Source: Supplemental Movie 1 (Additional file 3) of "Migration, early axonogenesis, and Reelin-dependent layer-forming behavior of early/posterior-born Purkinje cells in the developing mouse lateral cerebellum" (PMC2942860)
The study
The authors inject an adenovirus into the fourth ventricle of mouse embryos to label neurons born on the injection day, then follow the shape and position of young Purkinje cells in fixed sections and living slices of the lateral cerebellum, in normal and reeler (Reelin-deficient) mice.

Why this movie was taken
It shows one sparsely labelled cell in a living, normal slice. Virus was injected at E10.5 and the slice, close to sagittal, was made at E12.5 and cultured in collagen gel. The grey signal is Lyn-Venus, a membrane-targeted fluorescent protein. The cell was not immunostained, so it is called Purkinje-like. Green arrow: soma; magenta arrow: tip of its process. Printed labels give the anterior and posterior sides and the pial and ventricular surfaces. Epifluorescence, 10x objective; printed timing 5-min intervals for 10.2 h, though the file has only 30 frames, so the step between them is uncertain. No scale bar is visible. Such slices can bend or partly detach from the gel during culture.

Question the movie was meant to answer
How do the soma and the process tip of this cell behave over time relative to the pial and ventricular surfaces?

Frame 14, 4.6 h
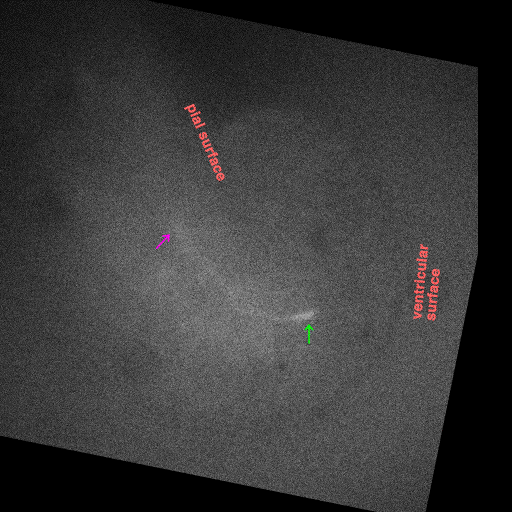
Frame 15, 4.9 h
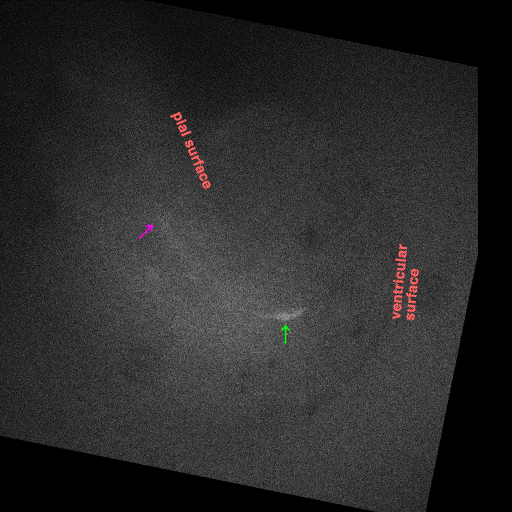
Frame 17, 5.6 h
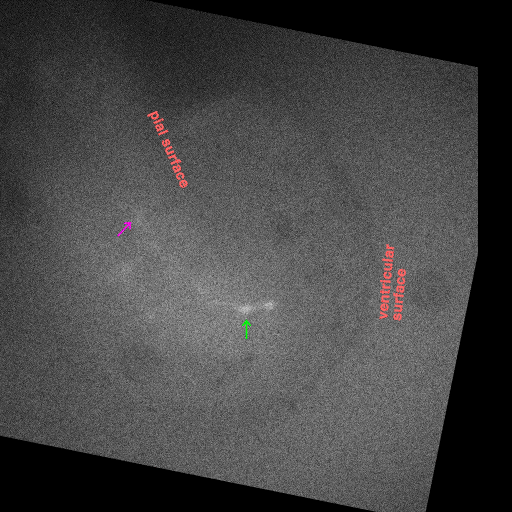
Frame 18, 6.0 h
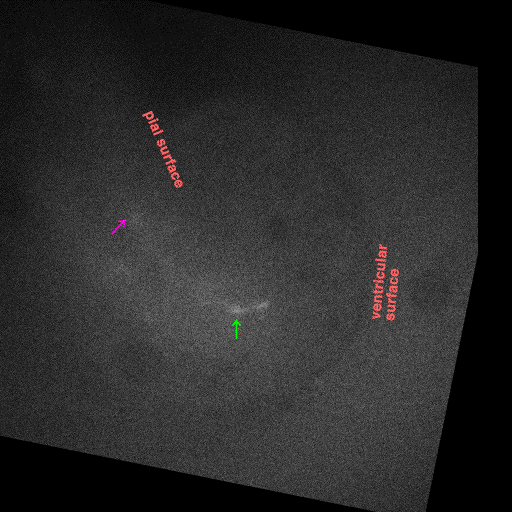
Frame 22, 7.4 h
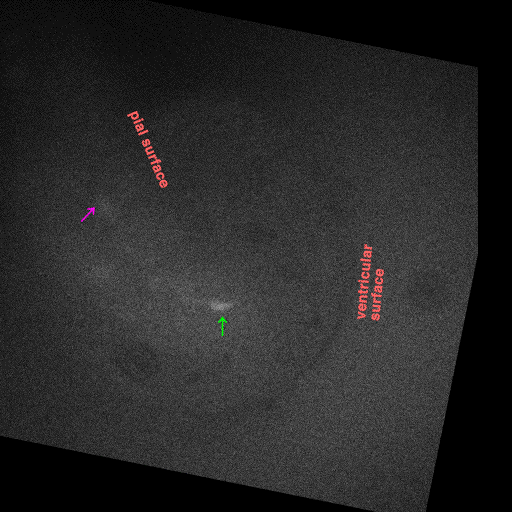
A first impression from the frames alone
The second swelling appears in the trailing taper behind the advancing body, so it may be a retraction bulb rather than a dilation ahead of the soma. Frames show: at 4.9 h there is one thick body with a thin taper behind it. At 5.3 h the front swelling continues that body's path, and a second swelling sits where the thin trailing taper had been. By 5.6 h it is about as bright as the front one. A dim bridge joins them until they close together at 6.3-7.0 h. Established: in other migrating neurons the swelling forms ahead, in the proximal leading process, and the soma then moves into it. Inference: here the order may be reversed. The main body goes first, membrane and cytoplasm then bulge in a rear remnant that is still anchored, and that bulb is pulled in. This would put the nucleus in front and weakens the earlier reading that it jumped with the rear. The alternative, a rear nucleus with a new front dilation, needs the 4.9 h body to be the rear swelling. That body would then have to stay almost still in the field while the tissue slid anteriorly around it.

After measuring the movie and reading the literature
A migrating neuron briefly shows a rear bulge
As one young Purkinje-like cell crept forward, a second bulge appeared where its tail had been, stayed still in the tissue for about 40 minutes, and then rejoined the front bulge, but without a nuclear label we cannot tell for certain which bulge was the cell body.

The test that would decide this, a nuclear label or the original 5-min frames, is not available. What follows concerns one episode in one cell.

A young Purkinje-like neuron leaving the ventricular side of the cerebellum briefly carried two bright swellings. Was the second a tail bulb behind the advancing soma, or was the front one the familiar dilation into which the nucleus later moves?

The swellings are real. The slice slides fastest just when the cell changes shape, so I tracked the surrounding tissue with the cell masked. In tissue coordinates one body advances from 319 to 313 to 305 px (frames 12-14, stretching). At frame 15 the peak is at 293 with a weak tapering rear. At frame 16 there are two peaks, 285 and 302. The front one continues to 274 and stops. The rear one holds at 302 for three frames, about as bright as the front, then moves up and is absorbed by frames 21-22. Two lumps beat one at four of four frames (16-19) but not at 15. The order the first reader described is confirmed.

Which lump is the soma is not. In six of six registrations the frame 15 peak lies 7-12 px ahead of the later rear lump, so it could become that lump only by moving backward. The front lump keeps the body's course, is wider in six of seven frames, and ends where the soma later rests; the authors' arrow follows it. These favour a soma in front. Yet in the same six registrations the rear lump stands within 5 px of the frame 14 body. A nucleus that stalled there while a dilation formed ahead also fits, and need not stand still in the field, as the reader argued it must. A fixed-boundary measure also fails to show the rear regaining signal. I give the tail-bulb reading about 55% and the classic reading about 35%.

The passages read do not mention it. Fig 4C at 6.1 h seems to draw a front soma with a thin trailing line and no bulge; Figs 3 and 12 and Additional file 4 add nothing on it. None of two other movies shows it, but neither has a comparable advance.

The kind is known. PMC3062553 states that transient bulbs at the rear occur in normally migrating SVZa neurons, and swellings ahead are standard. What is left is a cell type, a separation of about 30 um and an hour-long duration, seen once. It is a modest lead.

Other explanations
1. Classic two-stroke nucleokinesis, about 35%: rear lump = nucleus-bearing soma, front lump = new dilation. For: rear lump within 5 px of the f14 body in 6 of 6 registrations; a forward shoulder or thick proximal process at f13-14; joining at the front lump's place looks like nuclear catch-up. The first reader's objection, that the body must stay still in the field, does not dispose of it: if the split began between f14 and f15 the body only has to stall in tissue. Against: at f15 the bright peak is already ahead and the rear weak; rear narrower in 6 of 7; about 30 um separation for over an hour exceeds interneuron swellings in PMC7642122 (13 um in its pharmacology controls; 10 min in its wild-type explants), though Purkinje cells need not match.
2. One soma squeezed into an hourglass, about 7%: fits stretching at f13-16; against, a very dim bridge over about 30 um at f18-19.
3. Second cell, division, focus or drift artefact, about 3%: one body becomes two and then one again; drift was removed; no second cell remains.

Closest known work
PMC3062553 (opened by keyword): nearest. Dynamin inhibition leaves tails on SVZa neurons, and the authors state that similar bulbs of membrane and cytosol at the cell rear appear transiently in normal migrating SVZa cells and usually resolve quickly, presumably by myosin II contraction. Same: transient rear bulb. Differs: SVZa neurons in gel, not an embryonic Purkinje-like cell in a slice; 'quickly' versus more than 1 h here. Left as new: cell type, about 30 um separation and duration, in one cell, and only if the rear lump is not the soma.
PMC5532600 (opened by keyword): swelling ahead of the nucleus; supports the rival.
PMC7642122 (opened by keyword): interneuron swelling ahead, with distance and duration.
PMC2942860 (source): Fig 4C line only.
Searches 14, 15, 21-23, 25-27, 34 returned no title or opening on rear bulbs in Purkinje cells; weak evidence of absence.

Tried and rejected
Unregistered tracking misleads: tissue slides up to 12 px per frame. Two-lump fits at f20-22 are unstable and used only to show merger. Flux conservation: total/background varies from 83 to 213 with flicker, so mass transfer is untestable. Width as a nuclear test: suggestive only. Fixed-boundary share: does not support regrowth of the rear, and is confounded by the front lump crossing the boundary. Registration choice as the source of the result: six patches give the same picture, but also place the rear lump close to the f14 body.

